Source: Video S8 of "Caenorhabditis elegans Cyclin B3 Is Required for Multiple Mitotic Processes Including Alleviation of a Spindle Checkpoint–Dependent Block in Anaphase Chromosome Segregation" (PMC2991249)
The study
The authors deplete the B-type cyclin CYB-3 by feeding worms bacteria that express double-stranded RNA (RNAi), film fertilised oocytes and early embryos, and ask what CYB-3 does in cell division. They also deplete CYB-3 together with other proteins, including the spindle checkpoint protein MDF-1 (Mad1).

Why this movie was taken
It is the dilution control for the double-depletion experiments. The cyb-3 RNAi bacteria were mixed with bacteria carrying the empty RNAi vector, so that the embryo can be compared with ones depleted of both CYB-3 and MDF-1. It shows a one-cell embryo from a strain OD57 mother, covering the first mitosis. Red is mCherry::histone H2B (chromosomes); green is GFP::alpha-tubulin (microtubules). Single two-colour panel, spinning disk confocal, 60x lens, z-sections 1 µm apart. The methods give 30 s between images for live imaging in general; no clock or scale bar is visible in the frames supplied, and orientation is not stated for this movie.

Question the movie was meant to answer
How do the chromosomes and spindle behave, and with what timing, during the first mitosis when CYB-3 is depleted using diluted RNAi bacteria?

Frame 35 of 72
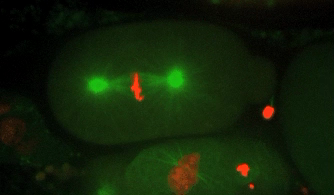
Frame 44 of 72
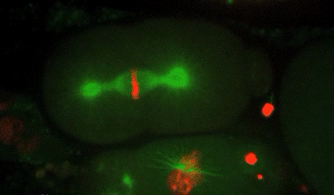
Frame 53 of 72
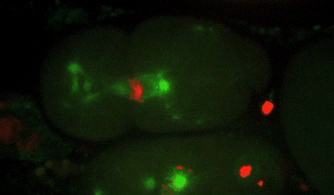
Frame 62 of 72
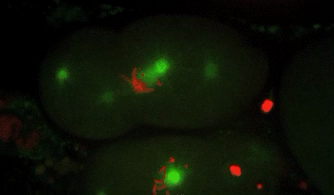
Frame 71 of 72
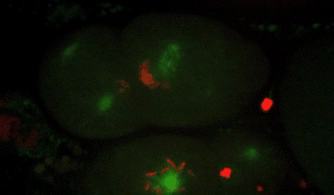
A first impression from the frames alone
The spindle body pinches off from its centrosomes and keeps its own inner tubulin caps. Seen: from frame 39 thin necks join each pole to a wider array around the plate. By frames 49-51 each side has an inner tubulin concentration close to the chromosomes, distinct from the outer aster debris. The anterior one becomes or acquires the bright focus of frame 53. The posterior one stays as a dim cap beside the chromatin to about frame 59, while the posterior centrosome material lies well away from it. Inference: kinetochore or chromatin microtubules outlast the centrosomal attachment, so the cohered plate keeps a small spindle with at least one end that may lack a centrosome. The shortening then reflects loss of the pole connection rather than movement of sisters.

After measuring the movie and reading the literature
Half-spindle outlasts its dissolving pole
In one worm embryo whose chromosomes failed to separate, a small cap of microtubules stayed at a fixed distance from the chromosomes on one side while the centrosome beyond it broke up and the link between them almost, but not demonstrably completely, disappeared.

The claim was that the spindle body pinches off from both centrosomes and keeps its own ends. Complete separation is not shown. Measured against flanking cytoplasm, some tubulin still joins the posterior cap to the nearest pole fragment in 16 of 17 frames; only frame 54 shows none that can be told from the flanks, and the link strengthens again after frame 57. This is one embryo, and the effect is on one of its two half-spindles. Whether the cap holds a centriole, or is made of kinetochore microtubules, cannot be tested in this movie.

What is seen is narrower. On the posterior side a tubulin maximum stays 16.4 +/- 1.3 pixels from the chromosomes for 21 frames. Meanwhile the link falls from 0.90 of the cap's brightness to 0.11 and the pole breaks into pieces. The cap slowly dims; it does not grow an aster.

The anterior side behaves differently. There is no neck separating a cap. The bright focus is the inner part of the opening centrosome ring. It stays with the spindle, brightens, and moves from 37 to 23 pixels from the plate. Later there are two larger tubulin centres on each side, and the posterior cap is a fifth weak spot. Four centres are what two centrosomes with separated centriole pairs would give, so the cap probably lacks a centriole; this is inference. The shortening argument fails: the side that shortens is the one still joined to its pole piece.

Narrow necks repeat in the one other strong cyb-3(RNAi) tubulin movie, on both sides, though unevenly from frame to frame. They are absent from control metaphase and nearly absent before anaphase when MDF-1 is also removed. A cap that remains after its pole breaks up was not seen again: in Video S6 the spindle body fades.

The paper reports the pinched poles, their worsening with time, and centrosome breakdown and re-formation beside aligned chromosomes. Figure 3C appears to include frame 49 of this embryo, and Figure S6 shows a fixed embryo with a compact spindle body beside a breaking centrosome. Later work explains much of the rest: few kinetochore microtubules reach the centrosome, and pericentriolar material is torn by pulling at mitotic exit.

Left as new, in one embryo, are the time course of the fading link, the steady cap distance, and the unequal fates of the two sides. A spindle that is strongly pinched but never cut is as good a reading as a true break. Centriole and kinetochore markers, in several embryos filmed this late, would decide.

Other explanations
1. The posterior cap is the dense end of a strongly pinched but never broken spindle. For: residual link above flanks in 16 of 17 frames, visible strand at 53 and 56, re-strengthening after 57; pinching is the paper's known phenotype. Against: frame 54 not above flanks, and gap/cap down to 0.11. Likelihood 0.6; this is now the leading alternative to a true break.
2. The cap is a centriole-bearing fragment. For: the anterior focus was one. Against: present from frame 41 before the pole breaks, fixed distance, never an aster, four other centres present. Likelihood 0.1; not excludable without a marker.
3. Bleaching, scaling or focus. For: overall green falls with time. Against: within-frame ratio changes on one side only while new asters brighten. Below 0.05.
4. Furrow squeezing as sole cause. Against: the neck starts at frame 41, before visible ingression, and lies poleward of the plate. About 0.05.
5. Depolymerisation or flux shortens the anterior half. Not testable here.

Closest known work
Nearest: PMC2991249 (source, opened): pinched poles, and Figure S6 shows spindle body plus breaking centrosome. Left over: time course of the link, constant cap distance, and the unequal fate of the two sides.
PMC5437269 (opened, passages): in wild-type one-cell spindles only 22% of kinetochore microtubules reach within 2 um of the centrioles; their minus ends selectively detach. Explains a plate-side array with little direct pole contact; no persisting half-spindle after pole breakdown in the passages read.
PMC3722485 (opened, passages): mitotic centrioles separate as pericentriolar material is torn by pulling; proceeds without separase. Same kind of event as the anterior split.
PMC7660922 (opened, passages): Drosophila cells lacking CycB3 can undergo cytokinesis without anaphase; no spindle detachment in the passages read.
PMC5829501, PMC7147112, PMC6684319 (openings only): pulling and phosphatases disassemble centrosomes at mitotic exit.
PMC10348741 (opening only): mammalian unfocused kinetochore fibres keep normal mean length.

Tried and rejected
Rejected: two matching inner caps (1 of 2 sides only). Rejected: anterior focus as a pole-less end. Rejected: shortening through loss of the pole link. Withdrawn after a check: that the posterior half tears completely away. Not used: pole-finder failures (S30 frame 13; S5 frames after anaphase onset). In S6 the body maximum lies at the plate edge, so a check there shows necks, not a separate cap. Three searches for a persisting detached spindle in C. elegans mitosis found no direct match; the search covers titles and abstracts only.

